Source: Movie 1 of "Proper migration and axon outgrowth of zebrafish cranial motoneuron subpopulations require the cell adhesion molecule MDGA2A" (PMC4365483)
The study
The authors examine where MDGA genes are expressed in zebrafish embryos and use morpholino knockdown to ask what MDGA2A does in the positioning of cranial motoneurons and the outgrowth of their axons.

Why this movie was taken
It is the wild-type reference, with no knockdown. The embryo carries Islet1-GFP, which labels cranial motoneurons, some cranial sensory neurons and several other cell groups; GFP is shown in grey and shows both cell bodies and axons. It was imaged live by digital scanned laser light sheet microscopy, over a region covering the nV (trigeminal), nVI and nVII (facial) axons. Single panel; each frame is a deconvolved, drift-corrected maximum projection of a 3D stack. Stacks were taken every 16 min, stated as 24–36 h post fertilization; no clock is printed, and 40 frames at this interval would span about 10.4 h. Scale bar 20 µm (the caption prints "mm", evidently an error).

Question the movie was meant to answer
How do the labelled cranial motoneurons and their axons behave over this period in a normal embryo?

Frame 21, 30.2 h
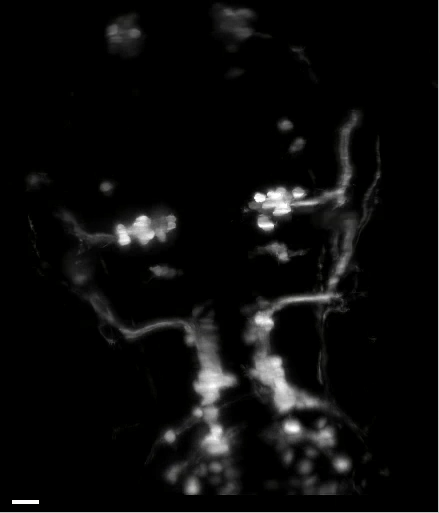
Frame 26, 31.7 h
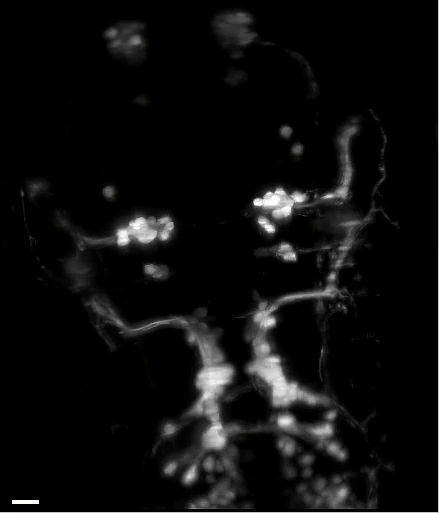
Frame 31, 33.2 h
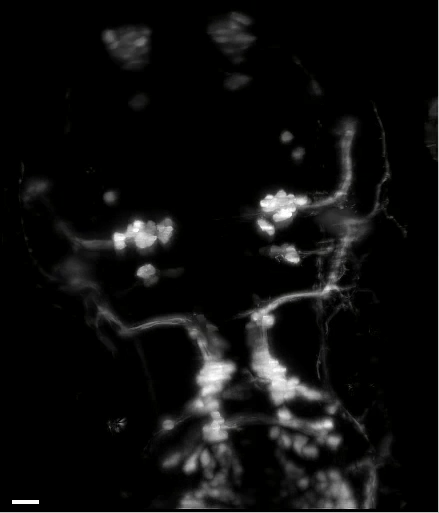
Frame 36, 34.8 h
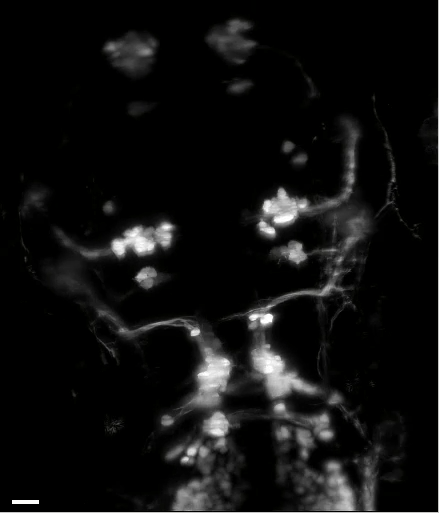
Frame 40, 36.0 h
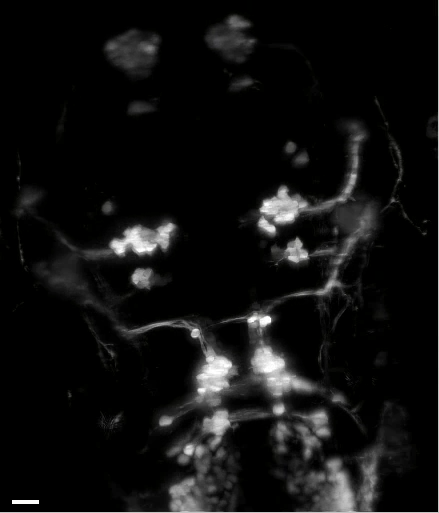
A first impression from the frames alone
An isolated spiky tuft appears beside the hindbrain and stays. Frames: a small cluster of fine radiating processes is visible from about 32.6 h and remains in nearly the same place to 36.0 h, with no clear soma or connecting axon. Faint streaks lie in the same general area from about 29.5 h. The faint caudal fibre of nVII on this side heads in this general direction but ends short of it. Inference: it could be a terminal arbor or growth cone of an octavolateral efferent seen where it surfaces, a sensory ending, or a non-neuronal cell such as an autofluorescent pigment cell or macrophage. The notes do not mention it.

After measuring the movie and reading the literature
The spiky tuft is probably an ear stone
A star-like tuft beside the hindbrain of one normal zebrafish embryo is one of about two speckled spots on each side, spaced roughly as two ear stones might be, and is more likely light from an ear stone sharpened by image processing than a nerve ending, though no image of the ear itself was available to prove it.

What would settle this could not be done: there is no brightfield view of the ear, no off-wavelength channel, no embryo without the transgene and no raw stack. What follows is therefore an inference from position, number, texture and timing.

The zebrafish ear at 24-36 h is a small vesicle beside the hindbrain with two ear stones, one at each end, mineralising by 26 h (PMC4360185). The spiky tuft in question lies in about this region. It is real: signal in 36 of 36 frames from frame 5, with an empty control box, 11-22 um wide late in the movie.

It does not first appear at 32.6 h. Faint signal is there from about 25.2 h and brightens sixfold between frames 28 and 29, without a jump in overall brightness. It does not stay steady: its mean log change per frame is 1.03 against 0.05-0.23 for axons. And it is not unique: about two speckled spots lie on 2 of 2 sides of this embryo, 34-38 um apart in 6 of 8 side-by-time bins, the other two being spoiled by a nerve. No labelled fibre reaches the tuft in 12 of 12 frames; the gap is 12-21 um, though clipping could hide a very thin one.

A similar star is seen in 1 of 2 morphant panels of Movie 3; Movie 2 does not cover the ear. That makes two embryos in all.

I judge otolith light about 75% likely. Otoliths are birefringent, irregular and of high refractive index (PMC5606998), and the images were deconvolved and maximum-projected (Fig. 4 legend), which could turn glare into spikes; that mechanism is untested.

Several measurements go against a clean reading. Only 1 of 2 spots tested flickers more than axons. Mirrored left spots miss the right spots by 13-27 um. The left rostral spot is very faint early and shifts 23 um, and a third speckle appears late on the right. The brightening is a step, not growth. The Movie 3 star drifts about 15 um.

Hair cells under the stones (8%) share the position and cannot be excluded. A pigment cell, macrophage or debris (8%) and an efferent arbor (4%) fit less well.

The source paper does not mention the tuft in the passages read, and its light-sheet figures (Figs 4, 5, S3, S4) are cropped away from it. The finding is ordinary: a caution against reading such tufts as axon terminals.

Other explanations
(a) GFP-positive hair cells, hair bundles or sensory endings at the two sensory patches (about 8%). For: the tether cells lie directly under the otoliths, so position cannot separate them. Against: no cell-like body, streaky texture, strong flicker of the left tuft. Untested: a hair-cell marker.
(b) Pigment cell, macrophage or skin debris (about 8%). For: star shape, isolation; Movie 3 has other isolated rings and specks; the shift of the left rostral spot and the drift of the Movie 3 star. Against: the main tuft keeps its place for 36 frames and speckles occur on both sides.
(c) Octavolateral efferent arbor or growth cone (about 4%). For: right region, spiky; a very thin axon could be lost in the clipped background. Against: no fibre in 12 of 12 frames, present from about 25 h, similar spots on both sides.
(d) Noise, compression or deconvolution texture with no object (about 2%). For: processed, compressed movie. Against: same place in 36 of 36 frames while the control box stays empty.
The remaining 3% is for causes not considered.

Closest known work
Nearest: PMC4360185 (opened, passages). Same: two otoliths at the anterior and posterior poles of each ear, mineralising by 26 hpf. Differs: seen by DIC, no light-sheet glare. What is left as new: only that such stones may show as spiky tufts in a deconvolved GFP light-sheet movie, a technical note.
PMC5606998 (opened, passages): otoliths are birefringent, high-index and irregular; differs in age (6 dpf) and method (optical trapping).
PMC3698489 (opened, passages): dorsal views of ears at 1 dpf; no spacing found.
PMC4827070 (opened, passages): two otoliths per ear; no spacing found.
PMC8255702 (opened, passages): lateral line efferents at 5 dpf; bears on the efferent rival, other age and marker.
PMC10273346 and PMC5722281 (opened, passages): no statement on otolith glare found.
PMC3555896 (search abstract only): two otoliths form at the anterior and posterior poles.

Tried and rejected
Pattern correlation between frames: tuft 0.72 (high-pass 0.46), right spot 0.79 (0.58), axons and processes 0.78-0.91 (0.51-0.76); overlaps too much to separate speckle from fine processes. Radial-orientation score -0.26 to 0.08 in 7 frames: no net radial direction, but not validated on a known star. Mirror test: misses of 17-37 px, not a clean match. Later right-side spacing (48, 49 um) discarded for nerve overlap. Two lobes along image x as entry and exit glints of the light sheet: not seen in the left profile, dropped. A global brightness jump as cause of the step at frame 29: rejected, total 1.21 of the movie mean at frame 28 and 1.22 at frame 29. Repeated frames: none, every consecutive pair differs. Movie 3 star strength rises 3.9 to 10.1 in frames 19-34, but the local background also rises, 1.6 to 2.8, and the early values in that box (up to 38) are higher, probably from nerve edges, so growth there is weak evidence. Searches for otolith glare in light-sheet imaging gave no direct match.

